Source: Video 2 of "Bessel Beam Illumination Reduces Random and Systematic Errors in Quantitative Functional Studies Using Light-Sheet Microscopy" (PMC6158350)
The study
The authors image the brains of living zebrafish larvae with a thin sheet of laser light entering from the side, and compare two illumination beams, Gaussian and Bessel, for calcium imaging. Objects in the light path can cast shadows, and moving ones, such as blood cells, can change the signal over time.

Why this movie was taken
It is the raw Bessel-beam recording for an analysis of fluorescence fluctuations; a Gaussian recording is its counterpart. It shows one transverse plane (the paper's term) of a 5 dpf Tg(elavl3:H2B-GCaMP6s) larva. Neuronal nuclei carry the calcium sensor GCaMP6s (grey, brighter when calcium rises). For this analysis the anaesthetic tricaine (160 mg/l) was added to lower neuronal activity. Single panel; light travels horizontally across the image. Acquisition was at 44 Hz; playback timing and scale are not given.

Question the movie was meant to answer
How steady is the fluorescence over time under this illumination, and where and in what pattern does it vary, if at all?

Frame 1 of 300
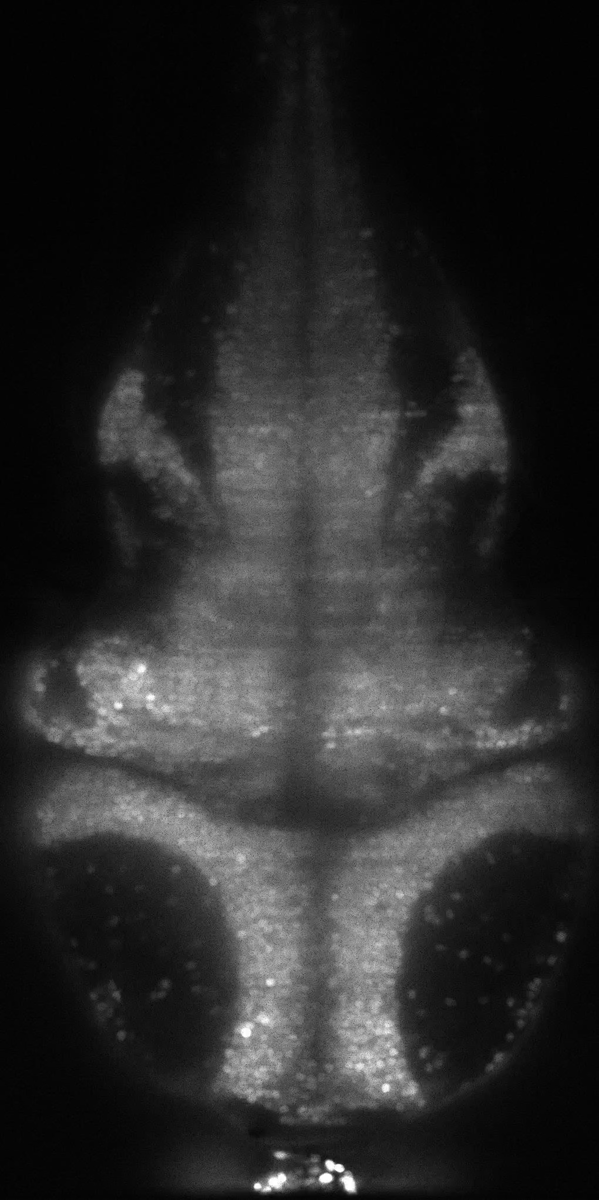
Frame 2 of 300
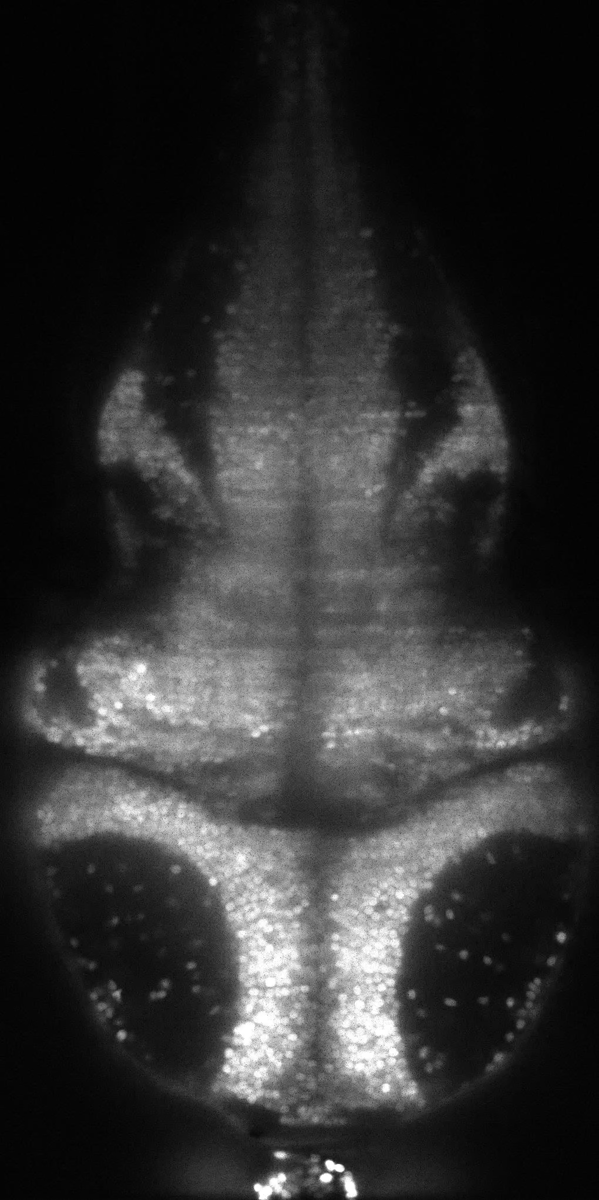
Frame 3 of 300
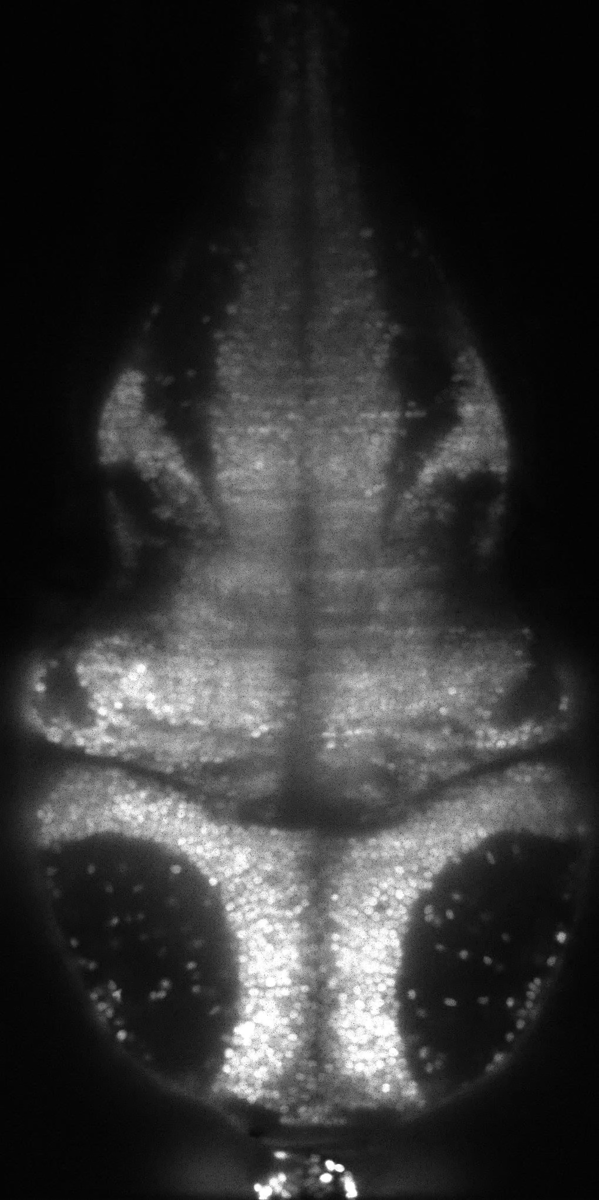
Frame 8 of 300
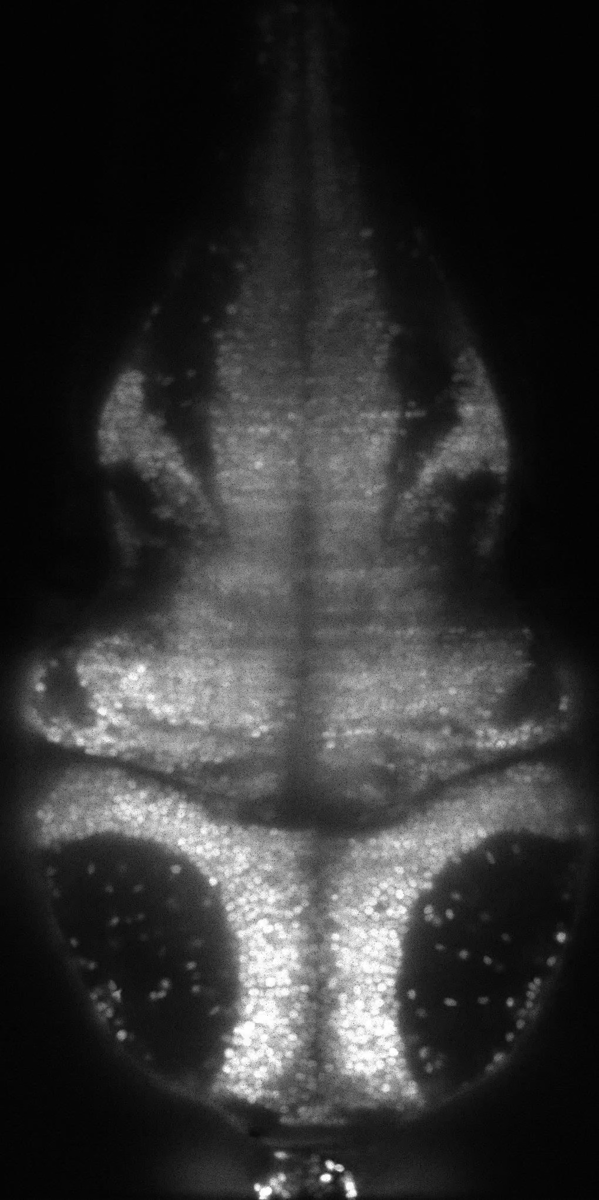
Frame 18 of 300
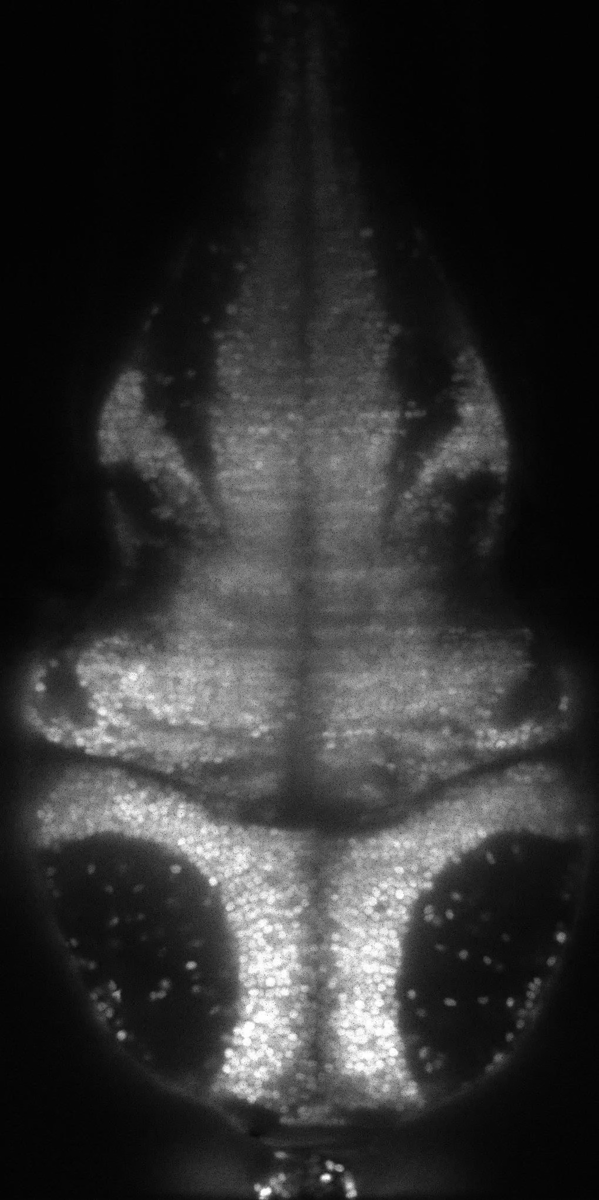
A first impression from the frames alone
The anterior cluster fades faster than nuclear GCaMP6s normally reports calcium clearance. The contact sheets show several saturated round cells at frame 1 and much weaker ones by frames 43-52, while the tectum hardly changes. The notes give a time constant near 30 frames, about 0.7 s at 44 Hz, several times shorter than the 3.5-4 s decay cited for nuclear GCaMP6s. Simple calcium clearance seen through the usual sensor is therefore awkward too. Candidates are an unusually fast calcium fall in light-sensitive pineal cells, reversible photoswitching or fast bleaching of a different fluorophore or autofluorescence, or clipping that distorts the early curve. The notes report the same fade in the Gaussian recording from a bright start, which favours a reversible process if the larva is the same.

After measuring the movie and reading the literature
Cells near the pineal dim as imaging starts
In one fish larva, nine of nine matched cells in a midline group in front of the midbrain start both laser recordings bright and lose more than half their light, mostly within about a second, so the dimming must recover; whether it is falling calcium or the light dimming the sensor was not tested.

What remains untested comes first: no movie has a dark interval, a power series, a fixed or sensor-free larva, or a pineal marker. Cause and cell identity are therefore inferred, from one larva.

The fade itself is plain. At the front of the brain, on the midline, a dozen or so round bodies begin the Bessel recording very bright and lose most of their light in about a second. Nine could be matched in the Gaussian recording of the same plane, and 9 of 9 fall more than twofold in both. Whichever recording came first, they recovered. Clipping hides the start of the brightest cells, but unclipped ones fall 3.9-8.2-fold, with half-times of 0.20-0.34 s in averages of three cells per movie. Tectal nuclei of similar brightness lose 5-7% early on.

A medial hindbrain/cerebellar group also fades. Chosen in one movie and measured in the other, 22 of 31 and 32 of 35 of its cells still fade, against 2-3% of nuclei outside that region. Their time constants, 22 and 28 frames, resemble those of the anterior cells. So the reader's speed mismatch is real against ordinary nuclear transients, which take about 3 s to halve in Video 5 and 2.2 s for nuclear GCaMP3, but it is not a property of the anterior cluster alone. It lies at or slightly below the unbinding time of purified GCaMP6s, adjusted for temperature by my own interpolation.

The best reading, at about 55%, is that these cells are active in the dark and inhibited by the blue sheet. Pineal ganglion cells carry elavl3-driven GCaMP6s and the achromatic class is inhibited by visible light; raphe neurons elsewhere behave similarly.

Several measurements speak against it. The earliest part (0.10-0.18 s) is too quick for easy explanation by calcium unbinding. No nucleus rises at onset. In Gaussian the general 7% fade has a similar time constant, 21 frames. In 7 of 9 matched cells the fall was quicker under the stronger Bessel beam, though by about a fifth, not threefold. And chromatic pineal ganglion cells in the nearest paper did not fall at laser onset. Reversible dimming of the sensor, known for a related voltage sensor (abstract), therefore keeps about 33%.

The text, figures and supplement passages examined do not report the fade, and the published deviation movies skip about 39 opening frames. What is left as new is the sub-second nuclear record, not light inhibition of pineal cells.

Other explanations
(1) Reversible light-driven dimming of the sensor, perhaps its calcium-bound form, about 33%. For: similar time constants in the cluster, medial cells and (Gaussian) all other nuclei; an early part faster than in vitro unbinding; no rising nuclei; of 9 matched cells the fall from 80 to 40 levels was faster under Bessel, which used about three times the power, in 7, equal in 1, slower in 1, median ratio about 0.8 (clipping affects several). Against: the fade is 2.2-8.4-fold here and 5-7% early in equally bright tectal nuclei; the rate gain is far below threefold, although in-plane irradiance is unknown; active nuclei in Video 5 stay bright for many frames (other larva). (2) Recovering autofluorescence or another fluorophore, about 7%: the cluster lies apart from the main tissue, but ordinary labelled nuclei fade at a similar rate. (3) Permanent bleaching, under 2%: 9 of 9 cells bright at both starts. (4) Clipping or display, under 2%: unclipped cells fade 3.9-8.2-fold. (5) Drift or focus, about 1-3%: cells keep position by eye. Pineal ganglion cell, photoreceptor, parapineal or habenula cannot be separated; pineal is favoured by midline position only.

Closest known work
Nearest opened: PMC13056136. Same: light inhibits achromatic pineal ganglion cells; elavl3:GCaMP6s marks ganglion cells, not photoreceptors; tegmental neurons lose calcium at two-photon laser onset. Differs: C-type pineal ganglion cells there did not fall at laser onset, which counts mildly against my reading; cytosolic sensor, two-photon. Left as new: a sub-second, recovering fade in nuclear GCaMP6s at the start of one-photon light-sheet recordings. Also opened: PMC7881645, parapinopsin photoreceptor calcium after 405 nm flashes, first sampled at 0.5 s; PMC4751628, raphe neurons with GCaMP6s at 1 Hz, 189 of 244 cells falling in light; PMC5138832, GCaMP6s off-kinetics; PMC4244806, nuclear GCaMP3 t1/2 off 2.19 s. Abstract only: PMC5987426, blue light reversibly bleaches cpGFP voltage sensors; PMC4575167, blue light converts GCaMP to red.

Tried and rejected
Speed peculiar to this cluster: rejected, other fading nuclei are about as fast, also when selected in the other movie. Permanent bleaching: rejected, 9 of 9 cells start bright twice. Clipping as cause: rejected with unclipped cells. Repeated frames: none. Selection of noise as fading nuclei: largely rejected by cross-movie selection, though outside the medial group the recurrence is weak, 6 of 17 and 7 of 33. Power test: inconclusive, leaning slightly to sensor dimming. Fade in STD movies: not testable, opening skipped. Second larva: not available.

